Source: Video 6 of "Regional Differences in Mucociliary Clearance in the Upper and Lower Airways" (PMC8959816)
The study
The authors track fluorescent beads on the airway surface of freshly euthanised mice to measure MCC, the movement of mucus and particles by beating cilia, in the nasal cavity and the trachea. In the trachea they look at the ventral wall (cartilage-bearing) and the posterior membrane (dorsal side, over the trachealis muscle).

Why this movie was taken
It is the wild-type control for a Bpifb1 knockout mouse, filmed separately. Greyscale fluorescence; bright signal is beads. By the general method, 200 nm beads are inhaled through the nose as an aerosol for 5 min before euthanasia; single beads are too small to resolve, so clumps are seen. The movie has two consecutive parts, labelled in the frames: first, the ventral wall seen through the closed, intact trachea; second, the posterior membrane seen through an opening cut in the ventral wall. In this set of experiments the trachea was opened 10–12 min after the wall measurement. Preparations were usually kept at 37 °C. Scale bar 500 µm (second part); no clock or frame interval is given.

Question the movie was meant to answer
How, if at all, do beads move on the ventral wall and on the posterior membrane of a wild-type trachea?

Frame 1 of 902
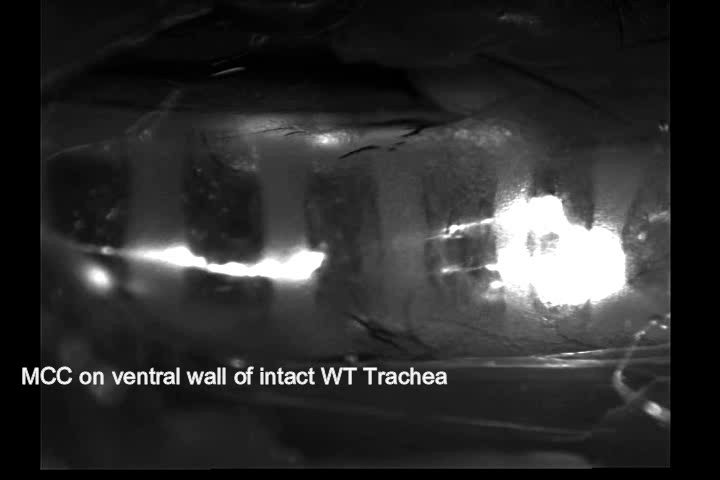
The mouse trachea clears itself with a ciliated epithelium. Multiciliated cells, interspersed with secretory cells, beat in coordinated waves in a thin liquid layer and carry mucus and trapped particles toward the larynx to be swallowed. In mice the secretory cells, mostly club cells, together with submucosal glands near the larynx, supply mucins and other secreted proteins. Cilia keep beating for some time after death because they run on the cells' own ATP, so transport can be followed without breathing or blood flow. The inhaled beads report where the surface layer goes, first on the ventral wall of the closed airway.

The beads are already unevenly gathered: a large clump, a long cord along the airway axis, and only sparse specks elsewhere, against paler crossbands that are probably the cartilage rings seen through the wall. Since beads arrived as an aerosol, this suggests that mucus has bound many of them together and that cilia have swept them into shared tracks. The thin strands leaving the clump lengthwise fit mucus drawn out along the axis, though uneven deposition could contribute. The clump saturates the camera, so its true extent is uncertain. One frame cannot show whether anything is moving, or which way.

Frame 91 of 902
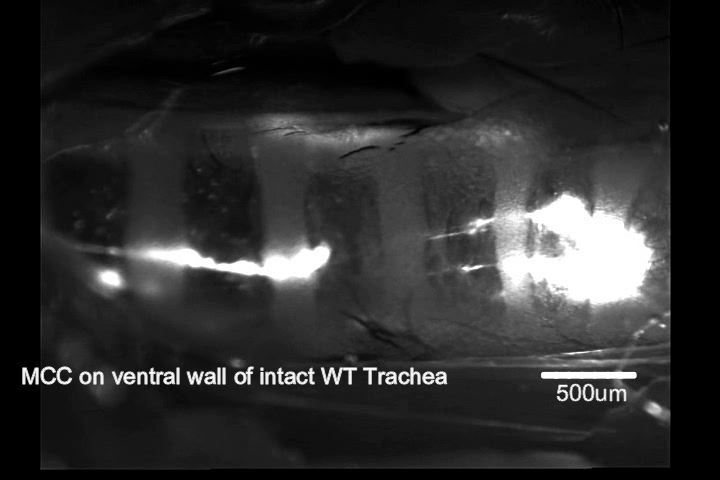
Cilia on the ventral wall are working: they carry the large clump lengthwise along the airway while the cartilage bands stay put, so this is surface transport rather than tissue drift. Its leading edge advances steadily by roughly 130 µm, presumably toward the larynx, although the movie does not mark that end. The two thin strands trail behind it, and bright knots within them move about as far, which supports the idea that mucus binds the beads into connected material.

The upper rear of the clump has also pulled forward, exposing wall that its beads had covered. The long cord moves the same way but far less, its front gaining only about 30 µm. Probably it is held back by tethering or weaker ciliary drive beneath it; mucus thickness could also matter. Many faint specks barely move, so they may be stuck or lie outside the lumen. Without a frame interval, only relative speeds can be given.

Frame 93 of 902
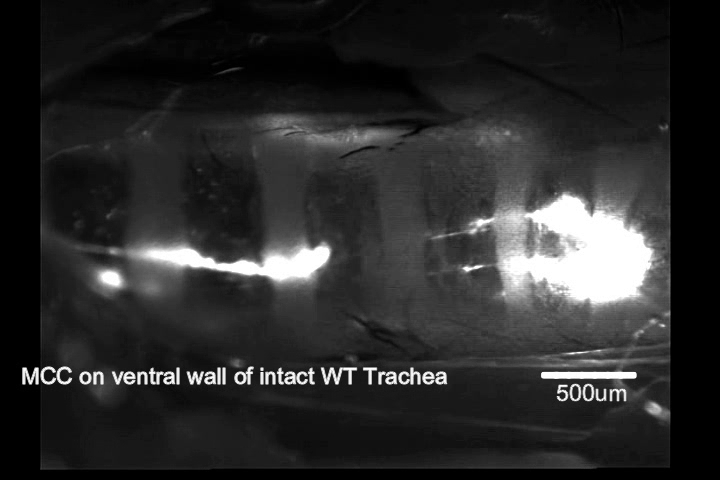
The ventral wall shows no measurable new transport over these two frames. The large clump, its two trailing strands and the slower cord keep essentially the same positions relative to the cartilage bands. This does not mean the cilia have paused. At the average pace seen earlier, about 130 µm over 90 frames, the clump would advance only about 3 µm here, too little to resolve.

The lack of any sudden jump or recoil fits a mucus-bound mass carried in small increments by many cilia rather than in abrupt slips, but so short an interval is weak evidence. The clump's saturated area and the wall beside it lose almost a tenth of their brightness at once, without any edge moving. That is too fast for beads to leave, so it is a change in image brightness, not dispersal or a change in the mucus.

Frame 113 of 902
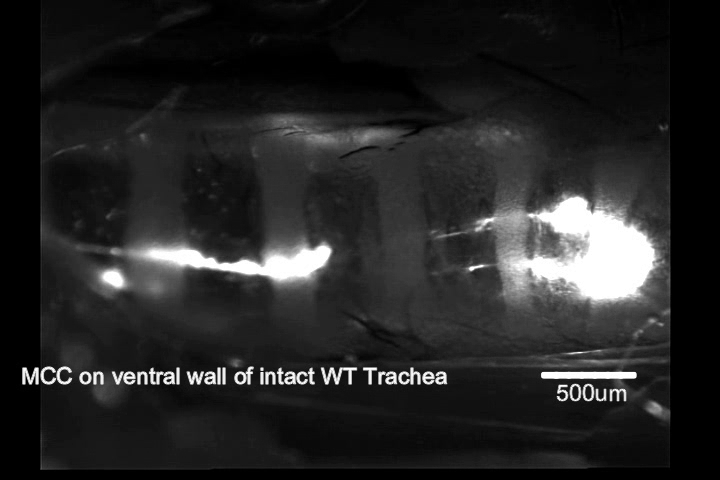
Cilia on the ventral wall keep carrying the bead-laden mucus along the airway in the same direction, while the cartilage bands stay fixed. The knots in the clump's trailing strands advance by roughly 25–30 µm and its front by about 15 µm, while the cord's tip gains 5 µm at most. The knots match the earlier pace, so the stillness of the last note was only too short an interval.

The clump's rear appears to change more than its front: its lower arm clears much of a cartilage band, and the bay between its two arms deepens. The wall around the clump dims by about a fifth over the same frames, however, so thin bead layers at the rear have probably dropped below camera saturation. The apparent retreat, and the front's apparent lag, are therefore not good evidence that the mucus mass is shortening. The knots are the safer guide to speed, and they do not show a comparable surge.

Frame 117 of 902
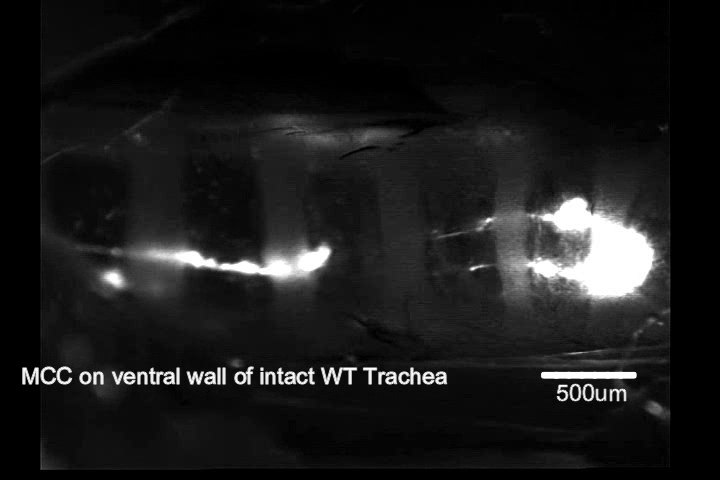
Mucus transport on the ventral wall makes hardly any measurable progress here. The knots in the clump's strands gain 10 µm at most and the cord's tip keeps its place against the cartilage bands, as expected when the earlier pace predicts only about 6 µm. The cilia need not have slowed.

The beads, cartilage bands and outer tissue all dim together, by about a third, so this reflects lower illumination or exposure rather than bead loss. With less saturation, the cord resolves into a chain of bead-rich knots joined by fainter stretches, and the clump's upper lobe looks partly separate from its main body. Probably mucus holds several aggregates in a strand, with beads packed unevenly, rather than forming one uniform rope.

The clump's rear arms also look thinner although they have not moved, which shows how far its outline depends on brightness. The knots remain the firmer evidence of transport.

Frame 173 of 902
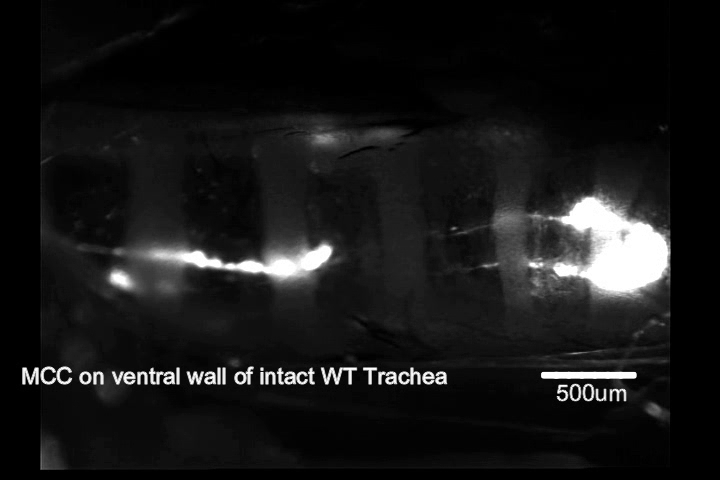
Cilia on the ventral wall keep a steady conveyor going: the clump's front and the knots on its two strands advance about 70–95 µm past the fixed cartilage bands, the pace seen earlier. Their similar speed fits mucus-bound beads riding as one connected load. The front now reaches the edge of the imaged field, so its advance may be underestimated.

The cord's knots move only about 30 µm and its leading tip barely 5–10 µm, so the cord is probably bunching against a held front. A separate bead aggregate beside its rear gains roughly 40 µm, so slower transport is not confined to the cord. Weaker local ciliary drive or stickier mucus there is plausible.

Strand knots blur as they pass beneath a cartilage band, probably because cartilage scatters their light. The clump's straight rear edge, which stays aligned with a band's border, is therefore probably partly scattered glow and does not mark where the load ends.

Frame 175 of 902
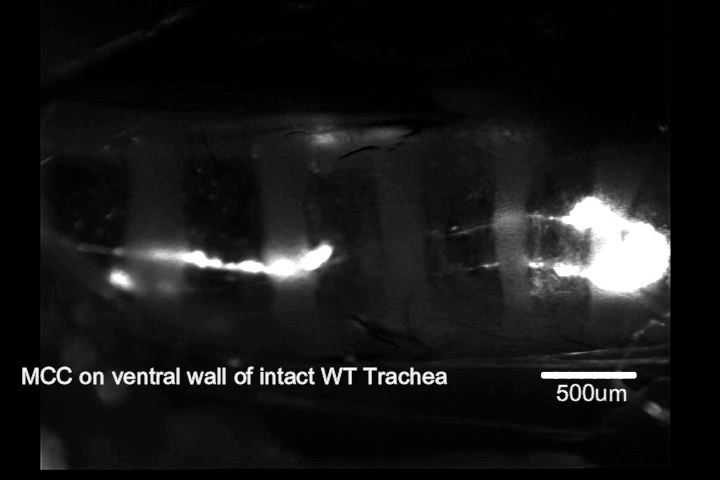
Mucus transport on the ventral wall makes no resolvable progress over these two frames. The knots in the trailing strands and the cord's beads keep their places against the cartilage bands, as expected when the established pace predicts only about 3 µm, under one pixel. Nothing here suggests that the cilia have slowed.

The clump looks slightly fuller: its front spreads a few pixels and the dim gap between its upper lobe and main body mostly fills in. Because the knots just behind it do not move and its outline swells a little on other sides too, this is probably a small rise in brightness or saturation, not bead-laden mucus closing the gap. The same sensitivity makes the earlier partial separation of the lobe a weak guide to how the mucus is organised, and leaves the strand knots as the better measure of transport.

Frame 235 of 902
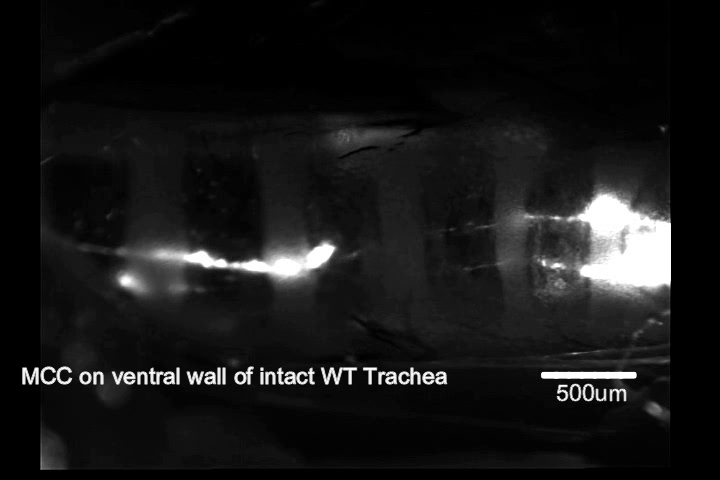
Cilia on the ventral wall carry the clump onward at an undiminished pace, and its leading part has now left the imaged field. The small knots in both trailing strands move about 70–80 µm past the fixed cartilage bands, close to the roughly 90 µm expected. The clump's lower rear arm appears to gain more, about 130 µm, but its thinning edge may simply have fallen out of saturation.

The cord's tip advances only 10–15 µm and the fainter stretch in its middle about 30 µm, so it goes on bunching toward its front. The aggregate beside its rear gains about 45 µm, which makes it slow but not as slow as the cord. A faint wisp of beads draws away ahead of the cord's tip by about 80 µm, as fast as the strand knots, and a blurred aggregate near the lateral margin keeps moving the same way before fading. Cilia just ahead of the cord and off the midline therefore seem to work well. This weakens my suggestion of weak ciliary drive around the cord, and makes adhesion or tethering of its bead-rich mucus more likely, although drive directly beneath it remains untested.

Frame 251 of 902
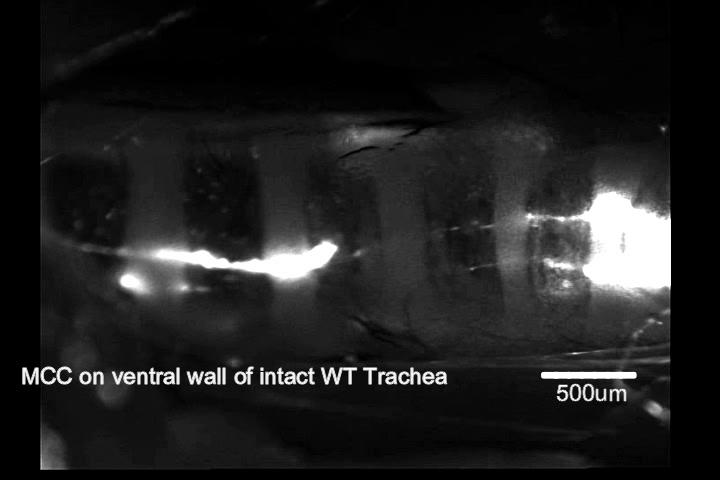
Cilia on the ventral wall go on carrying bead-laden mucus lengthwise without a visible pause. The knots and trailing tip of the clump's lower strand, and the loose bead patch beside it, advance gradually by roughly 25–40 µm past the fixed cartilage bands, at or slightly above the earlier pace. The patch keeps up although it has no obvious link to the strand, so cilia are probably driving a wider sheet of mucus, of which the strands are only the bead-rich lines.

The cord's tip gains only about 10 µm, while the faint wisp ahead of it moves about 25 µm and so draws further away. This again favours local holding of the cord over failed cilia nearby.

The clump fills in and the cord seems to lengthen backward, against the direction of transport, as the whole tissue brightens; this is rising saturation, not bead accumulation. The clump's rear border still matches the cartilage edge, which supports scattered glow there.

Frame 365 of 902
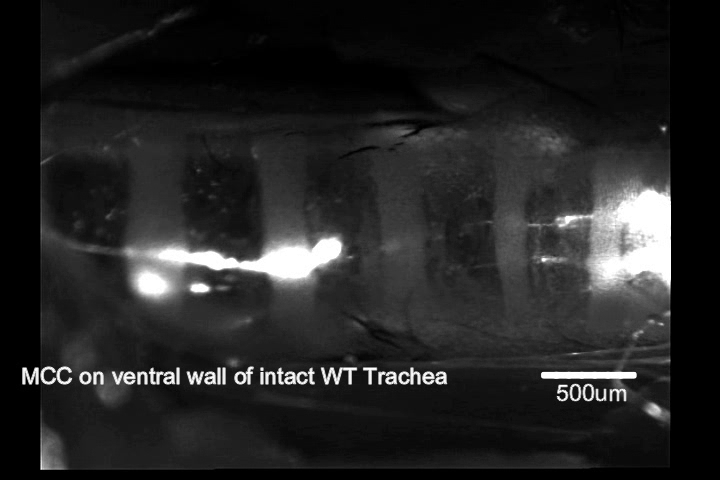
Cilia on the ventral wall keep the conveyor running without an evident pause: the knot on the clump's upper strand advances about 160 µm past the fixed cartilage bands, matching the established pace. On the lower strand, the old knot travels under the next band while a new one emerges from the band behind, so its apparent stillness is a replacement. The loose patch also leaves the gap, supporting broad transport. As the clump exits, the cartilage it covered stays hazily lit, strengthening the scattered-glow reading of its rear edge.

The cord's tip gains only about 25 µm, while faint beads ahead travel about 135 µm and aggregates beside its rear roughly 85–115 µm. Cilia thus work both ahead of and beside the cord, making local adhesion or tethering of its mucus more likely, though weak drive directly beneath remains possible. The cord's middle gains about 50 µm, twice as much as its tip, so the mucus is being pushed together rather than stretched. That places the hold near its leading end. A pull from the thin strand running back from it would stretch the cord instead, so that strand is unlikely to be the tether.

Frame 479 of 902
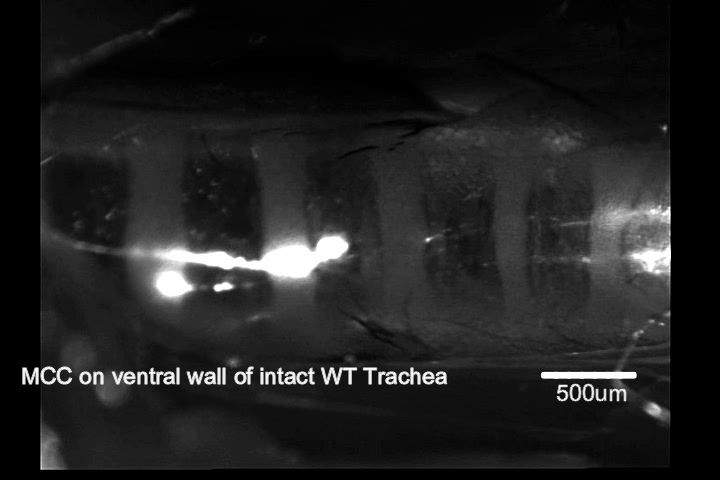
Cilia on the ventral wall have now carried nearly all of the large clump out of the imaged field, still without an evident pause. Its broad mass narrows to two bead-rich arms, in line with the strands that trailed it. The strand knots advance roughly 150–200 µm past the fixed cartilage bands, at or slightly above the earlier pace. The last cartilage band dims as the clump leaves, further evidence that much of its brightness was scattered bead light.

The cord's tip gains only about 30 µm, while its middle gains about 45 µm, so its mucus keeps bunching behind a held front. The tip now looks like a knob on a narrow neck, but the neck lies where the cord leaves the cartilage band, so scattered glow over the band probably exaggerates it. A small streak emerges from beneath the band ahead, having travelled about 200 µm at full strand pace; it is the faint beads last seen on the near side of that band. It lines up with the clump's upper strand, suggesting a shared track. The aggregates beside the cord's rear gain 100–125 µm, so local adhesion or tethering remains the likelier explanation for the cord's slowness.

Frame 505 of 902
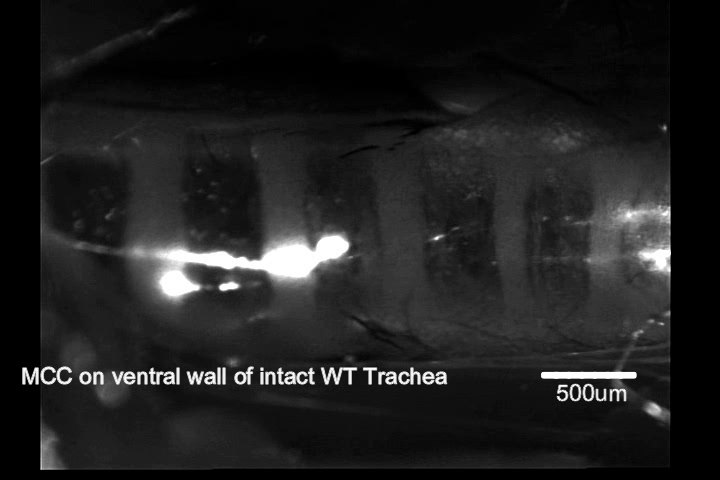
Cilia on the ventral wall keep transporting at the established pace. The small streak ahead of the cord emerges fully from beneath its cartilage band and gains about 40–45 µm, and the rear of the clump's remaining lower arm retreats about 40 µm toward the field edge. The upper arm thins to scattered beads, and the cartilage around it dims again as the load leaves.

The two aggregates beside the cord's rear advance together by about 25–30 µm, while the cord's tip barely moves, by roughly 5 µm. This is further evidence of cord-specific holding, by adhesion or tethering. The larger aggregate now tapers toward the smaller one, which could be mucus stretched between them. However, its front is just clearing a cartilage band, so reduced scatter may simply reveal a shape already there.

The lower strand's knot at the last band's edge looks stationary. Beads may be stuck there, or successive ones may be vanishing under the cartilage, so it is not a reliable guide to speed here.

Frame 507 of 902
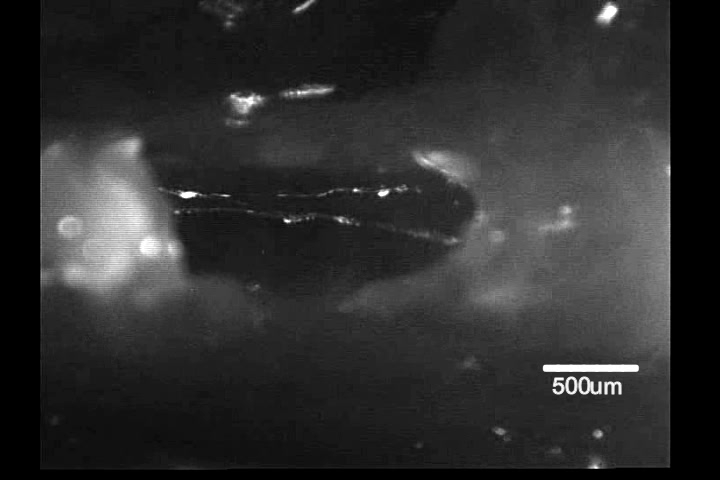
The movie now turns to the posterior membrane, the cartilage-free dorsal wall over the trachealis muscle, seen through an opening about 1.7 mm long cut in the ventral wall. The change from the last frame is a switch of view some 10–12 minutes later, so the loss of the clump and cord is not clearance.

Beads on this surface lie mainly in two thin, knotted lines along the airway axis, roughly 100–250 µm apart, with few visible between them. Aerosol deposition alone would hardly draw such lines, so cilia have probably pulled bead-laden mucus into strands here too. Alternatively, beads may have settled in lengthwise folds of the membrane, which trachealis contraction can produce. The upper line is interrupted, so its mucus may be broken or simply bead-poor there.

Bright blurred tissue at both ends is probably the out-of-focus cut wall, and beads on it do not report posterior transport. A single view shows neither movement nor direction, nor whether opening the airway altered clearance.

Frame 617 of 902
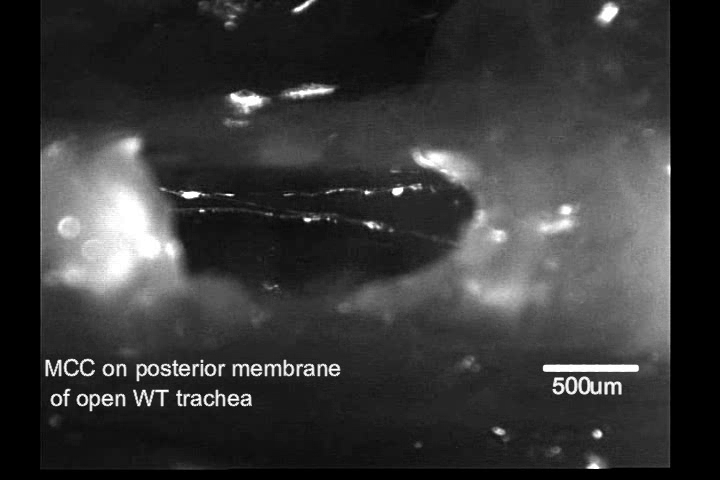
Cilia on the posterior membrane are working too: they carry bead-laden mucus lengthwise past the stationary cut edges, at a steady pace. On the lower strand the leading knot advances about 150 µm and the one behind it about 100 µm. Bead movement along both lines makes passive settling in membrane folds unlikely, though folds could still guide the strands.

The upper strand speeds up downstream: its rearmost knot gains only about 10–20 µm and its far knot about 75–80 µm. Its knots therefore spread apart, as expected if elastic mucus is pulled forward while held behind, perhaps stuck near the cut edge; uneven ciliary drive is an alternative. The lower strand is different. A knot entering from beneath the rear edge gains about 125 µm, more than the roughly 90–105 µm of the two ahead of it, so this strand is not held at its rear and stretches only toward its front. A separate small aggregate near the lateral margin gains about 105 µm, so transport is not confined to the strands.

The lower strand's bead-rich front leaves toward the cut edge, and thinner, bead-poor mucus follows. The rear wall brightens while the dark membrane does not, so this is a change in image contrast, not bead accumulation. Frame intervals are unknown, so speeds cannot be compared with the ventral wall.

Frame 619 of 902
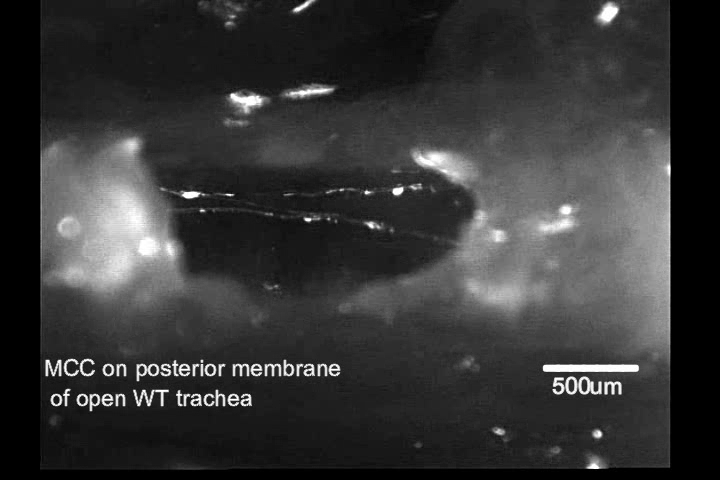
Mucus transport on the posterior membrane makes no resolvable progress over these two frames. The knots on both strands and the small aggregate near the lateral margin keep their places relative to the cut edges. Even the fastest knot, at its earlier pace of about 150 µm over 110 frames, would gain only about 3 µm, so the cilia need not have slowed. The strands also show no snap or recoil, which is compatible with steady pulling but is weak evidence over so short a time.

The cut wall at the rear end dims sharply without changing shape, and two compact bright spots near its edge stand out from the former glare. They were already there, probably out-of-focus bead clumps on the wall. The dark membrane becomes slightly brighter at the same moment and no beads leave, so this is a change in image contrast rather than in illumination or bead number, and says nothing about clearance.

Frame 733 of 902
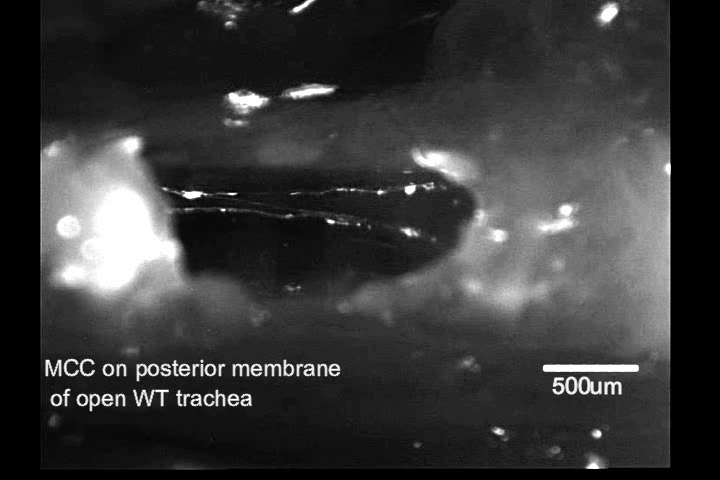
Cilia on the posterior membrane keep pulling the bead-laden mucus lengthwise, gradually and without a visible pause, while the cut wall and the bead clumps outside the opening stay put. The lower strand's leading knot gains about 190 µm and the small aggregate near the lateral margin about 115 µm, at or slightly above their earlier pace. The upper strand's far knot gains about 65 µm, a little less than before, while its rear knot again moves only about 10 µm, so the mucus between them keeps lengthening.

The lower strand again stretches only toward its front. Its rear and middle knots each gain about 115 µm and keep their spacing, while the front knot pulls ahead. Its rear is therefore carried freely, and the stretching lies further forward, perhaps where ciliary drive is stronger. Holding by adhesion or tethering remains plausible for the upper strand, whose rear knot appears linked by a fine thread to the lower one.

The rear wall's renewed glare appears early while the dark membrane dims, so it reflects image contrast rather than arriving beads.

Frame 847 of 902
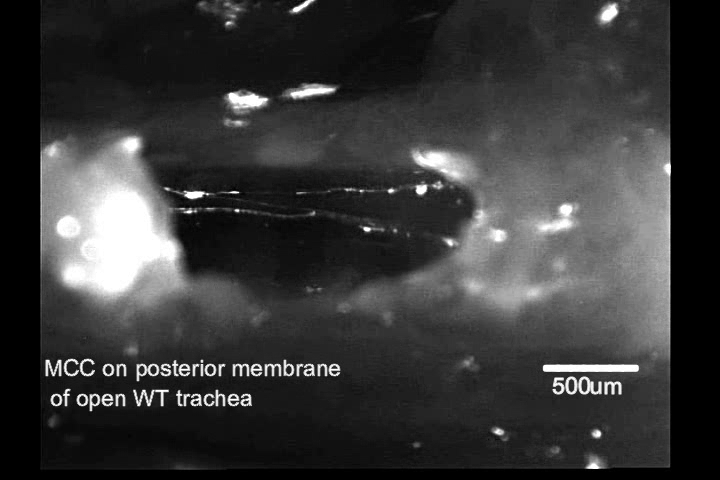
Cilia on the posterior membrane keep hauling bead-laden mucus lengthwise, steadily and past unmoving cut edges. The lower strand's leading knot gains about 210 µm and reaches the downstream edge, where the beads just ahead of it disappear, probably passing beneath the wall rather than piling up.

The knot behind it speeds up to about 185 µm, from roughly 115 µm over a similar span earlier, while the next one back gains only about 125 µm. Stretching therefore now reaches further back than I described. Further back still, the strand does the opposite: the rear knot slows to about 75 µm, from about 115 µm, and beads entering from beneath the rear edge close up behind it. Each knot thus changes pace according to the stretch of membrane it has reached, which favours local differences in ciliary drive or adhesion, though pull from the mucus ahead could contribute downstream.

The upper strand still stretches: its far knot gains about 60 µm and its rear knot about 10 µm, again favouring holding at the rear. The aggregate near the lateral margin gains about 110 µm, its earlier pace, so transport across the membrane is uneven rather than failing.

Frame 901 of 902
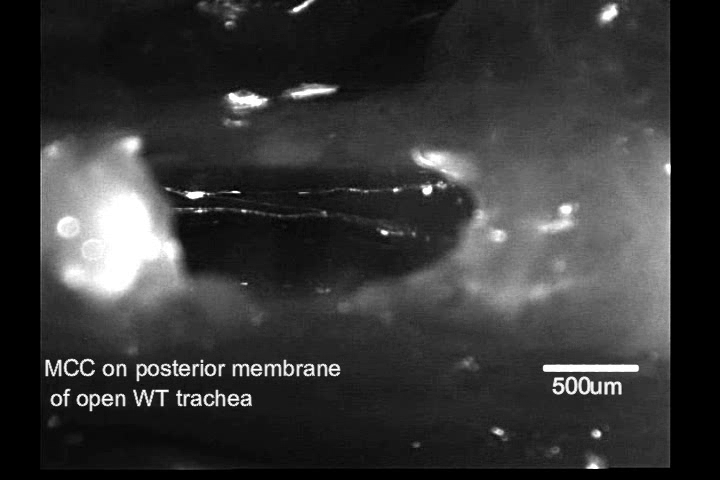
Cilia on the posterior membrane keep clearing bead-laden mucus, at an undiminished pace along the lower strand. Its leading knot slips progressively out of sight at the downstream cut edge, with no beads gathering there, strengthening the reading that it passes beneath the wall rather than piling up.

The knot behind it gains about 90 µm and the next one back about 60 µm, so that strand is still stretching as mucus speeds up downstream. The upper strand's far knot gains only about 25–35 µm and its rear knot barely moves, so its front is now somewhat slower than when the opening was first imaged. That again favours holding at the rear, perhaps with tension growing as the strand stretches. The aggregate near the lateral margin gains about 45 µm. A small streak becomes visible further back and advances about as fast, probably fresh cargo emerging from beneath the tissue edge.

In this wild-type trachea, then, both walls move beads, largely as mucus-bound strands and aggregates whose speed varies locally. Cutting the airway open did not abolish transport, though any effect on speed cannot be judged here.

